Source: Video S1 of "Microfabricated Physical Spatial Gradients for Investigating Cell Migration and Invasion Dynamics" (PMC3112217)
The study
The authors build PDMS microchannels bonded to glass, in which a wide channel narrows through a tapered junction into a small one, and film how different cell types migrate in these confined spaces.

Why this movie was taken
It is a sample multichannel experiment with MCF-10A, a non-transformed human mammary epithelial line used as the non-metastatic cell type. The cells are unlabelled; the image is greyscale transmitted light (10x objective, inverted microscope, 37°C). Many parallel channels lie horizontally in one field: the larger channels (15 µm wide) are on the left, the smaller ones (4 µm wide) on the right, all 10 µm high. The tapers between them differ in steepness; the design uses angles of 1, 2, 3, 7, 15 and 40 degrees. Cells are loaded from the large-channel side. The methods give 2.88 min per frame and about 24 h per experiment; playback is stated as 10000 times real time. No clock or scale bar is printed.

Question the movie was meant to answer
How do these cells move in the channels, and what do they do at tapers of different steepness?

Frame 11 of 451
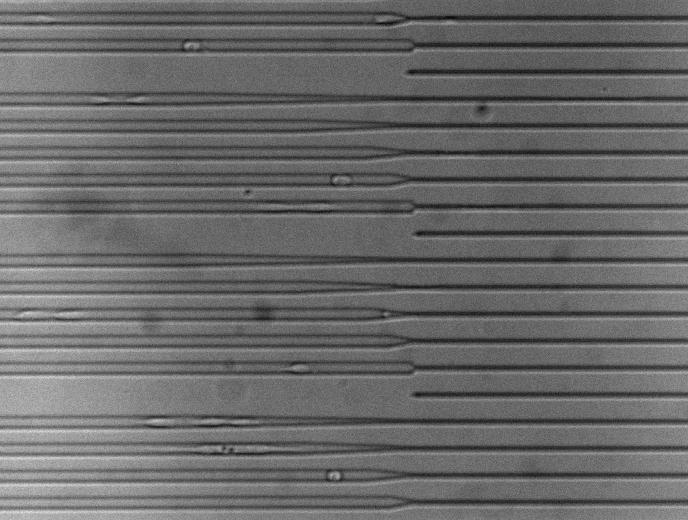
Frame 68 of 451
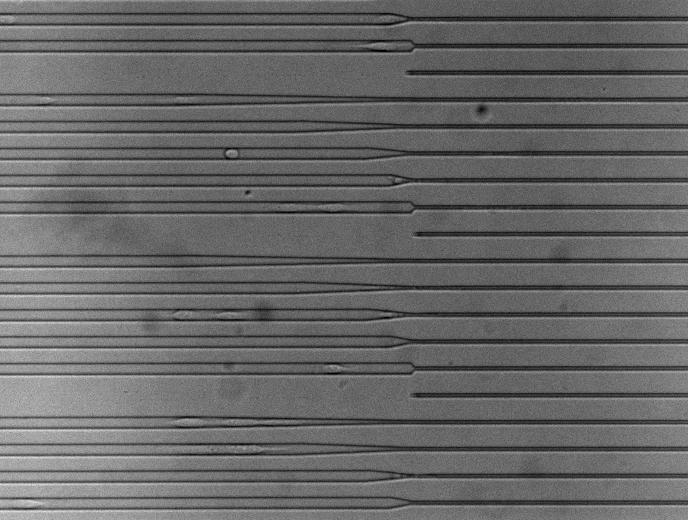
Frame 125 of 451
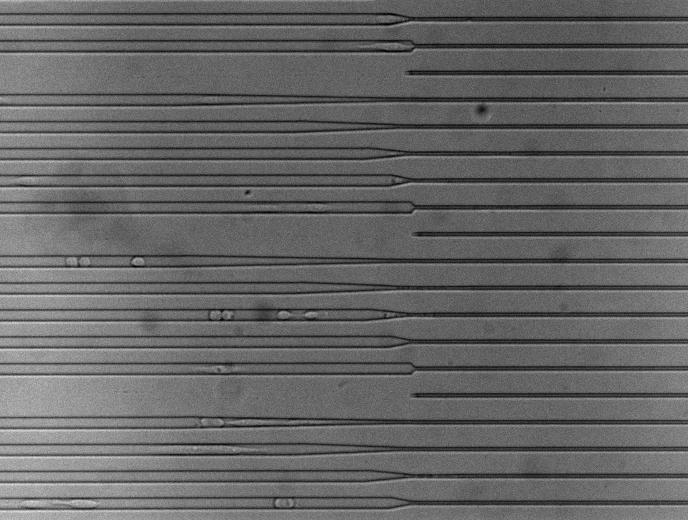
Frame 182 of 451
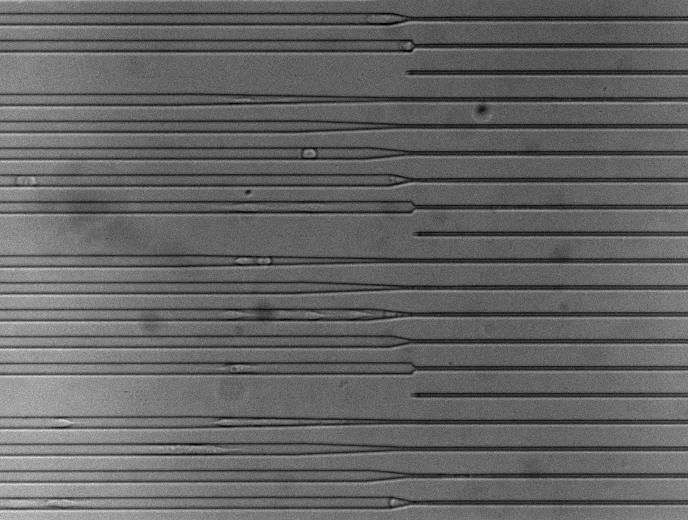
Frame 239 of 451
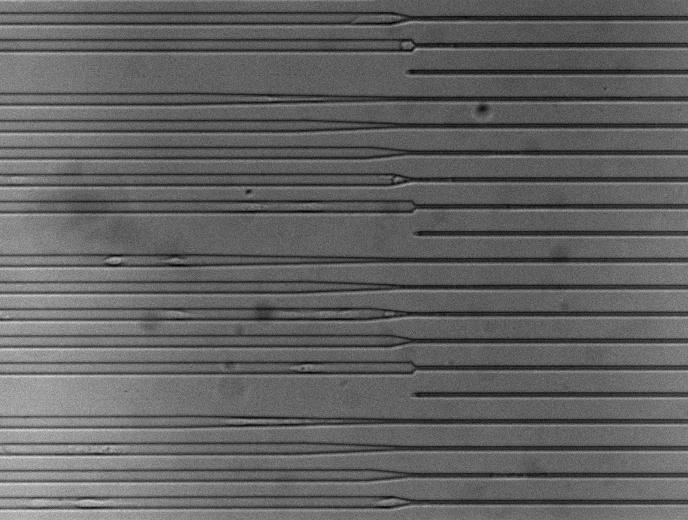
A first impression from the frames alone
After hours in the taper, a cell returns faster than it arrived. On the way in, the compact cell covers nearly equal distances between evenly spaced frames (26, 39, 52, 65), at about 2 µm/min. After about 3 h thinned in the taper it goes back along the same channel at about 2.8 µm/min, again nearly constant, and leaves the field. That is roughly 40% faster in the same geometry. Other work links nuclear compression to raised actomyosin contractility, so squeezing may leave a lasting contractile, fast state. By contrast, the cell that bounced off an abrupt mouth after about half an hour slowed and re-spread on its way back. A dose effect of time under compression is a guess from two cells.

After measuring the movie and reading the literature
Squeezed cell backs out faster than it came
Two of seven filmed or plotted breast epithelial cells that turned back at a narrowing left about 1.4 to 1.6 times faster than they arrived, both after about three hours of deep squeezing, but one returned at equal speed and four slower, so squeezing is not shown to be the cause.

First, what could not be shown. Whether squeezing causes the faster return needs many cells graded by thinning, a nuclear label and a block of contractility. None exists here, so the mechanism is untested.

The observation itself is sound. One compact MCF-10A cell travels to the taper at 4.23 px/frame, is wedged and thinned for about 3.2 h, and goes back along the same channel at 6.19 px/frame. The track is unbroken, with no second cell and no division. Both cell edges agree, and the short-block speeds of the two legs do not overlap. Drift, repeated frames and a shared speed change do not explain it.

How often does it happen? Counting five turn-backs in this film, Video S6 and the cell plotted in Fig 5D, 2 of 7 MCF-10A cells returned faster, 1 equally fast and 4 slower. The second fast one is S6, which the first reader had not seen: 4.3-5.0 in and about 7.1 px/frame out, though only about nine frames of its return are filmed. Both fast returners had been deeply thinned for about three hours. The other five seem to have been thinned less or more briefly, so 2 of 2 against 0 of 5 fits a deformation effect. But I made this grouping by eye after seeing the speeds. In other cell types there is no support: 0 of 3 comparable MDA-MB-231 tracks, one of which had entered the small channel, and 0 of 1 BAEC.

Time alone is not the dose. The channel 2 cell stayed about nine hours at an abrupt mouth and came back slower. Nor is the speed special: a channel 16 cell with no taper contact in the film ran at 6.24 px/frame, and newly divided cells at 5.3-7.1. The first reader's contrast case, channel 12, did return slower (2.87 against 3.77).

I had thought that compact shape explains speed. I tested it, and it is only weakly true: Spearman -0.37 over 52 dependent windows of six cells, and channels 2 and 8 hold compact cells that return slowly. So I am left with a plainer reading: reversal resets a cell's speed, up or down, for reasons not visible here. The cell was also about 20% longer on return, so growth remains open.

The nearest paper I opened, PMC10729874, reports lasting speed after confinement in MDA-MB-231. What would be new is the same effect in normal-type cells that fail to pass and reverse. Two cells make that a lead, not a finding.

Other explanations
1. Deep squeezing leaves a lasting fast state. For: 2 of 2 MCF-10A cells seen deeply thinned for about 3 h and then returning (channel 5, S6) sped up; the other turn-backs were less or only briefly thinned. Against: 1 MDA-MB-231 cell that entered the small channel returned no faster (0.83); unsqueezed cells can be as fast. The grouping by thinning was made after seeing the speeds and thinning was judged by eye. Missing tests: a larger sample graded by thinning, nuclear label, myosin/ROCK or cPLA2 block; none can be run here. About 20%.
2. Dose effect of time alone. Against: channel 2 stayed about 190 frames (about 9 h) at an abrupt mouth and returned slower. About 4%.
3. Growth or cell-cycle progress over about 4 h. For: channel 5 is about 20% longer on return. Against: S6 changed only about 12 to 13 px; length does not predict speed well. About 15%.
4. Flow, gradient or attractant pull upstream. Against: 4 slow returns in the same film and opposite motion in channel 12 at the same time. About 5%.
5. Different cell or timing fault. Against: continuous kymograph, no shared speed change. About 1%.

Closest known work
PMC10729874 (opened, passages read): MDA-MB-231 cells keep raised speed 200 µm after leaving a 7 µm collagen track for a 15 µm one, if confined for more than 200 µm; depends on vinculin, linked to front-placed mitochondria. Same: fast movement in a wide track after confinement. Left as new: non-transformed cells, failed passage with reversal, and the same cell's arrival as its own control; in 2 cells only.
PMC7153896 (opened, passages read): MDA-MB-231 cells reverse at the ends of flat lanes with variable reversal time and large velocity variation; no squeezing.
PMC3112217 (source, opened): Fig 5D is an equal-speed case.
PMC12867410, PMC12675006 (search results only, not opened): nuclear deformation and confined migration.

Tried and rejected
Different cell, division in the taper, repeated frames, drift, shared speed change: rejected. Upstream pull: disfavoured by slow returns and opposite motion. Dwell time alone: rejected by channel 2. My own idea that compact cells are fast and long ones slow: tested and only weakly supported; two compact returners are slow. Reversals away from the tight taper after cell contact in channel 10 also slowed (5.29 to 2.78, 5.81 to 3.15). Video S5 as an independent movie: rejected, correlation 0.96 with channel 15 here.

